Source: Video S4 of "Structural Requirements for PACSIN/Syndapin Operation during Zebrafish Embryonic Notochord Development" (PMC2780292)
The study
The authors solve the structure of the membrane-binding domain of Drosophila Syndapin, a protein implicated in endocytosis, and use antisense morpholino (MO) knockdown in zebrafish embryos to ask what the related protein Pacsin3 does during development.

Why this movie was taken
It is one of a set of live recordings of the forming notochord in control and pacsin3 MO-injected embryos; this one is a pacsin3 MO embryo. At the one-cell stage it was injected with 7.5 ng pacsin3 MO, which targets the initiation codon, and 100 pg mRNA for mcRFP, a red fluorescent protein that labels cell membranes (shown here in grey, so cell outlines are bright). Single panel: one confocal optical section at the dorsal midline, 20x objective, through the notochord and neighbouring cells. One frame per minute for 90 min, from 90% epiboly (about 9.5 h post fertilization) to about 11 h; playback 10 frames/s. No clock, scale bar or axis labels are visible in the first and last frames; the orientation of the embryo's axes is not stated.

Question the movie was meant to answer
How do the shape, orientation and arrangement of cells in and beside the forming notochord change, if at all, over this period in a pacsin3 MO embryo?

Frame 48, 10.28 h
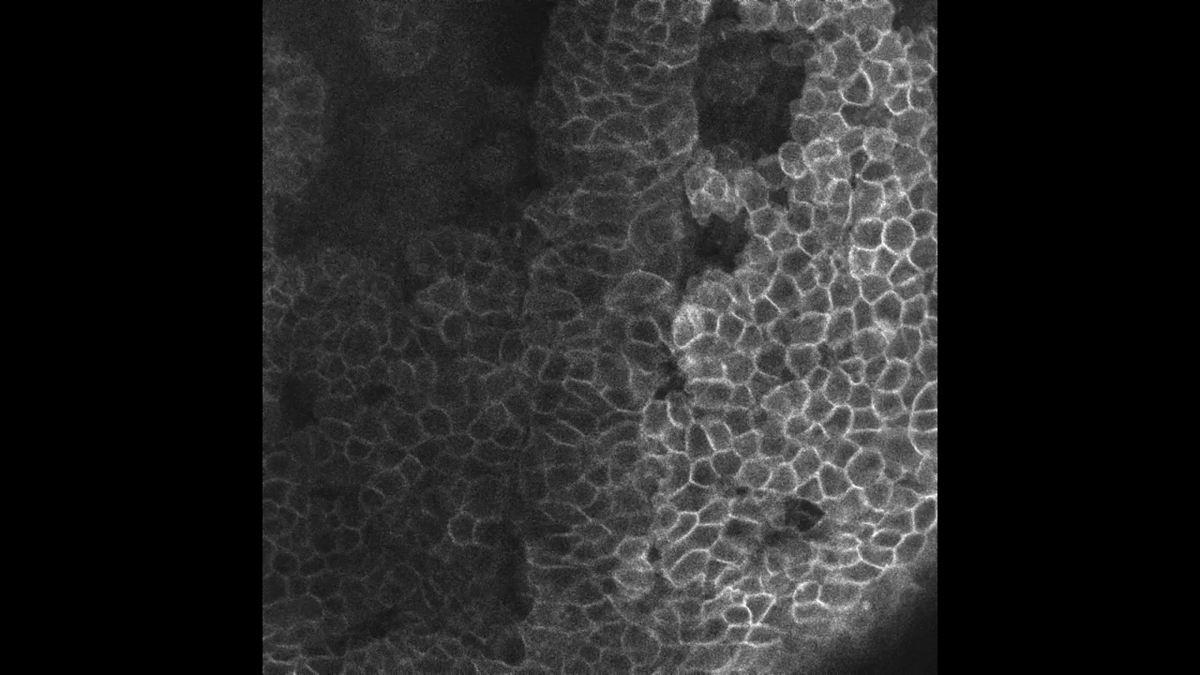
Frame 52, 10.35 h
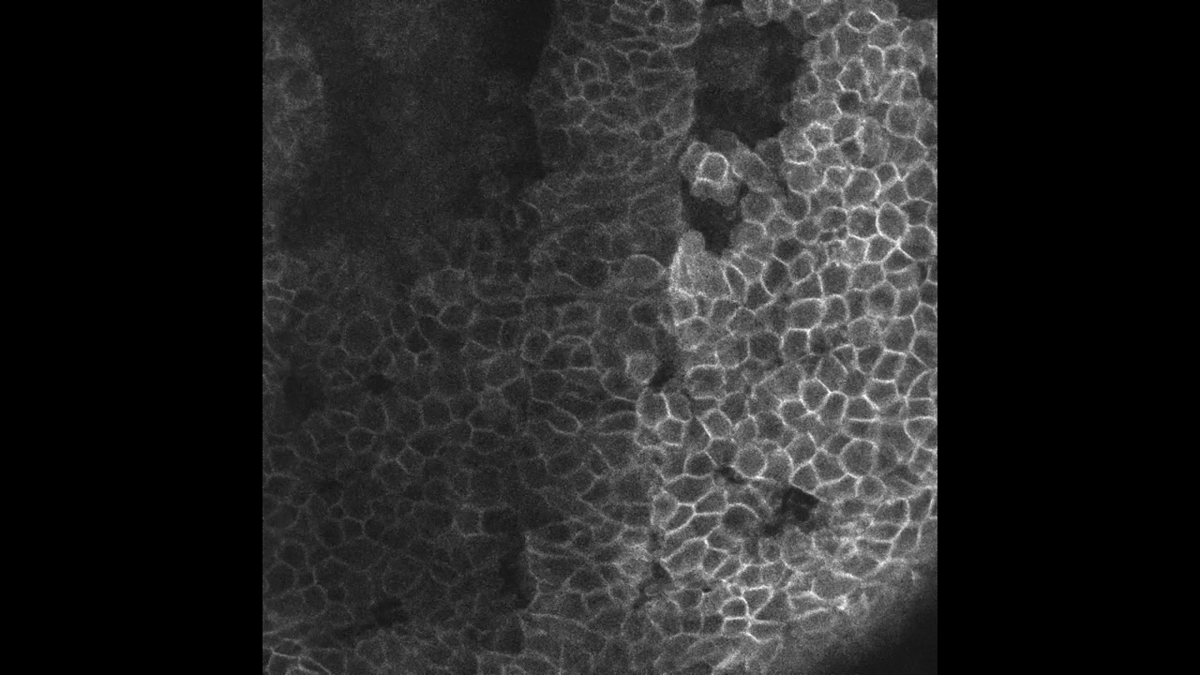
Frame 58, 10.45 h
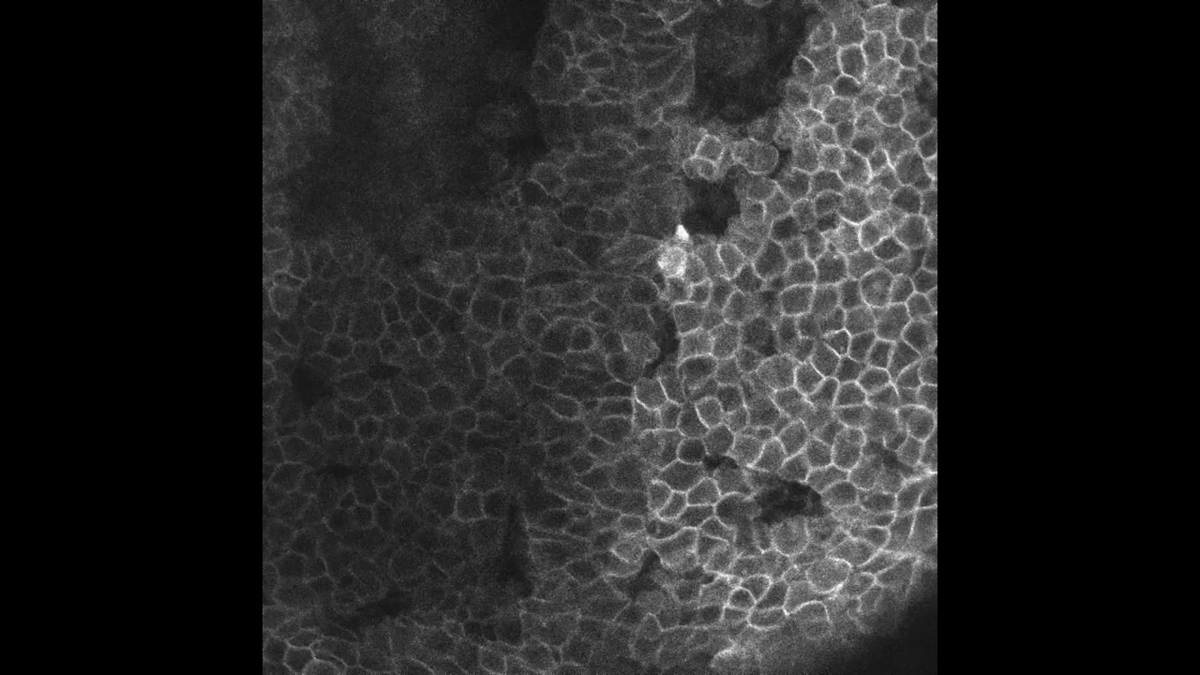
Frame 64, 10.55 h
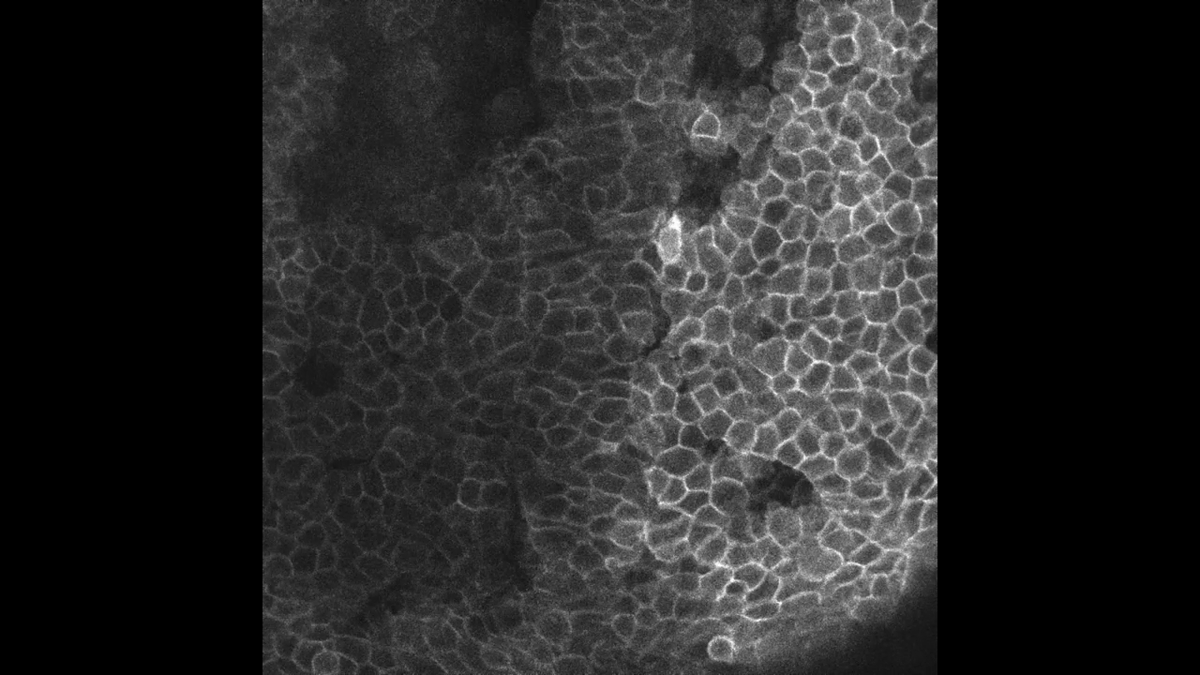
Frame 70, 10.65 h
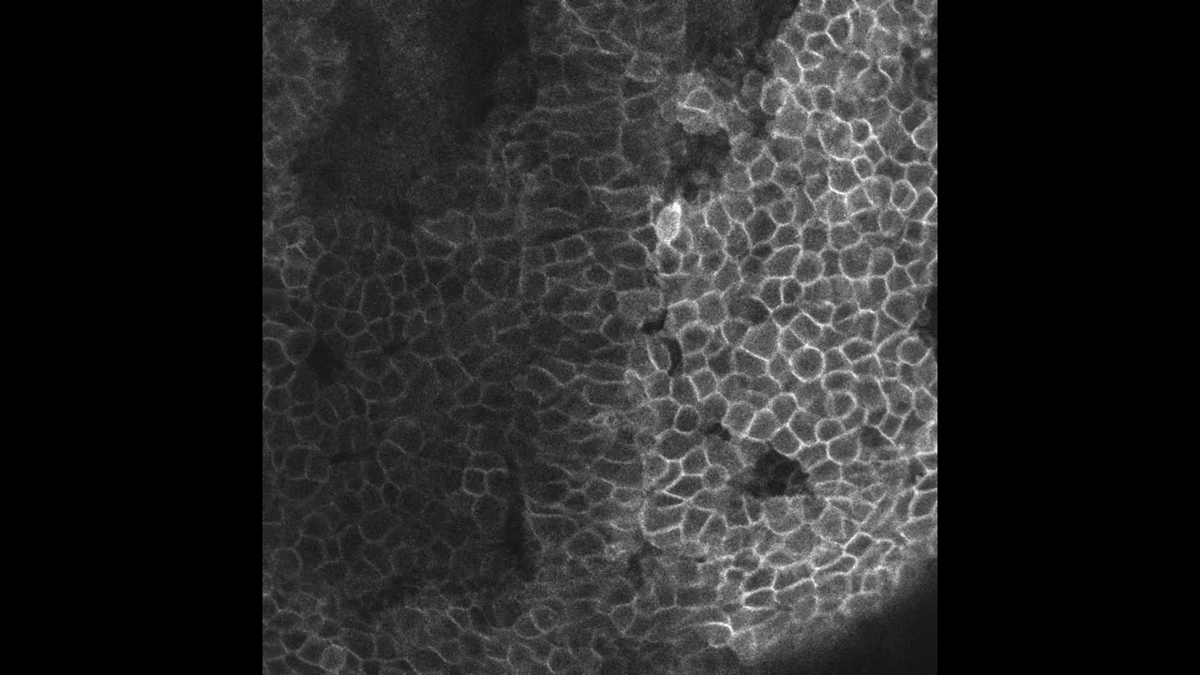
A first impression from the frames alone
A border cell advances, balloons, contracts and fills with membrane label before fading. Seen: from about 10.22 h one strongly labelled cell advances along the axial border and pushes a rounded tip into the pocket (10.35 h). It then contracts and turns intensely bright with a brighter point at its front (10.43-10.60 h), becomes oval by 10.65-10.70 h, and is a dim ragged patch by 10.77 h. While brightest, it looks filled with label and not just outlined, unlike its neighbours. Inference: folded plasma membrane on a retracting cell, internalised membrane, or a dying, compacting cell could each do this. Pacsins link endocytosis to actin (background), so a membrane-retrieval fault during retraction is worth considering. One cell cannot show that the knockdown is the cause.

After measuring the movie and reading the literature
A blebbing border cell compacts and leaves view
In one fish embryo with reduced Pacsin3, a bright patch, apparently a single cell, moved quickly along the edge of the forming notochord, pushed a balloon into a gap, became a small bright body and was lost from view; what the cell was, and whether the knockdown mattered, is untested.

What cannot be tested comes first. This is one channel and one optical section per minute, so cell identity, death and dependence on the knockdown are all untested. The full sequence was seen in 1 cell, in 1 of 4 movies (1 of 3 embryos).

Within that limit the event is real. A spindle-shaped cell lies in the cleft between notochord and paraxial mesoderm at frames 39-41. A bright patch then runs up the border, a smooth balloon enters the pocket (frames 50-55), and a bright bead and body replace it, becoming an oval last clear at about frame 78. Gain change, splicing and saturation do not account for it.

The bright point advances at about 14 px/min against 2.7 for the flank, as one kymograph streak. This is a track of the brightest point, with one misplaced frame omitted, and the point stalls at frames 50-54 while the balloon goes ahead. After compaction the body moves with the tissue, at 3 px/min. The cleft fills while the cell is there and later reopens only partly. One travelling cell is favoured over cells tilting in turn, but not proven.

The "fills with label, then fades" reading needs narrowing. The cell is filled in most frames, not all. It was already bright before ballooning, dim while ballooned, and bright again (1.55-1.86, about 1.25, 1.70-1.74), so compact shape can explain brightness without new internal membrane; this is inference. Its area falls threefold. Whether it also fades is unresolved: the disc ratio barely changes, but the smoothed peak drops from 207 to 163, and the thresholded mean is biased upward.

Comparisons weaken any special status. A second cell in this embryo enters the opposite cleft, becomes a bright teardrop and is lost, but it has no balloon and does not travel along the cleft. The control has a bright filled cell away from the border, and control objects score as high or higher for filling. The other three movies show no full sequence in frames and hits examined.

Best account: one loose blebbing cell that compacts and leaves view, dying (0.35) or healthy (0.30). A Pacsin-specific retrieval fault is unlikely (0.05); the paper's vesicles are in fixed notochord cells.

The passages read and Fig. 6 do not describe it. The nearest paper opened, PMC13522565, has apoptotic cells pushed and engulfed in early zebrafish embryos; fast balloon-shaped migration is known from an abstract. What is left as new is the location and the order of events in one cell.

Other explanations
Exclusive with the above, which totals 0.65.
1. Different cells tilting or rising through the section in turn: 0.20. For: diffuse overlapping signal at f42-46 and f50-54, stalled maximum at f50-54. Against: one near-linear streak, cleft reopening. Untested: z-stack.
2. Pacsin-dependent failure of membrane retrieval: 0.05. For: the paper shows internal vesicles in fixed severe-morphant notochord cells (Fig. 6E). Against: brightness preceded contraction, no vesicles resolved, the cell lies at the border and not inside the notochord, and the control has a bright filled cell. Untested: endocytic marker, rescue.
3. Other, including mitosis or passive debris: 0.10. Dividing cells in S2/S3 round up large and split in two; this one gives no visible daughters.
Gain, splicing and clipping are excluded as the cause.

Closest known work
Nearest opened: PMC13522565 (passages read): in early zebrafish embryos, Bax-induced, membrane-labelled apoptotic cells are moved by epithelial arms without their own motility and are engulfed. Same: compact membrane-labelled body that moves and is lost. Different: induced death, surface epithelium, blastula to early gastrula. Left as new: only the place (notochord-paraxial cleft, late gastrula) and the balloon before compaction, in 1 cell of unproven fate.
Also opened: PMC9285741 (passages), a PACSIN review citing the source paper; no such event in the passages returned.
Seen as abstracts only: PMC4328143 (fast balloon-shaped stable-bleb progenitors in early zebrafish embryos), perhaps the closest in behaviour; PMC2994655 (mesendoderm cells migrate with blebs in gastrulation); PMC10110502 and PMC6391022 (blebbing germ cells).

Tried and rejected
Smoothed-brightness detector: rejected for comparing movies (hundreds of hits in S1, near-zero division in S2/S3). Filled-object detector: recovers the main cell (13 detections), the second cell (3) and control cells, but also gives 60 detections in S2, 32 in S1 and 17 in S3, against 25 in the main movie, many in dim areas or ordinary round cells. Counts are therefore not compared, and they do not show an excess in the main movie. Maximum filled score was 2.01 for the main cell against 2.48 in the control and 2.20 in S2, so its filledness is not unique.
Mitosis by comparison with dividing cells; gain and clipping. A control rosette with a bright centre was set aside as not a travelling border cell. Absence in the other movies rests on sampled frames plus detector hits, not on viewing every frame.

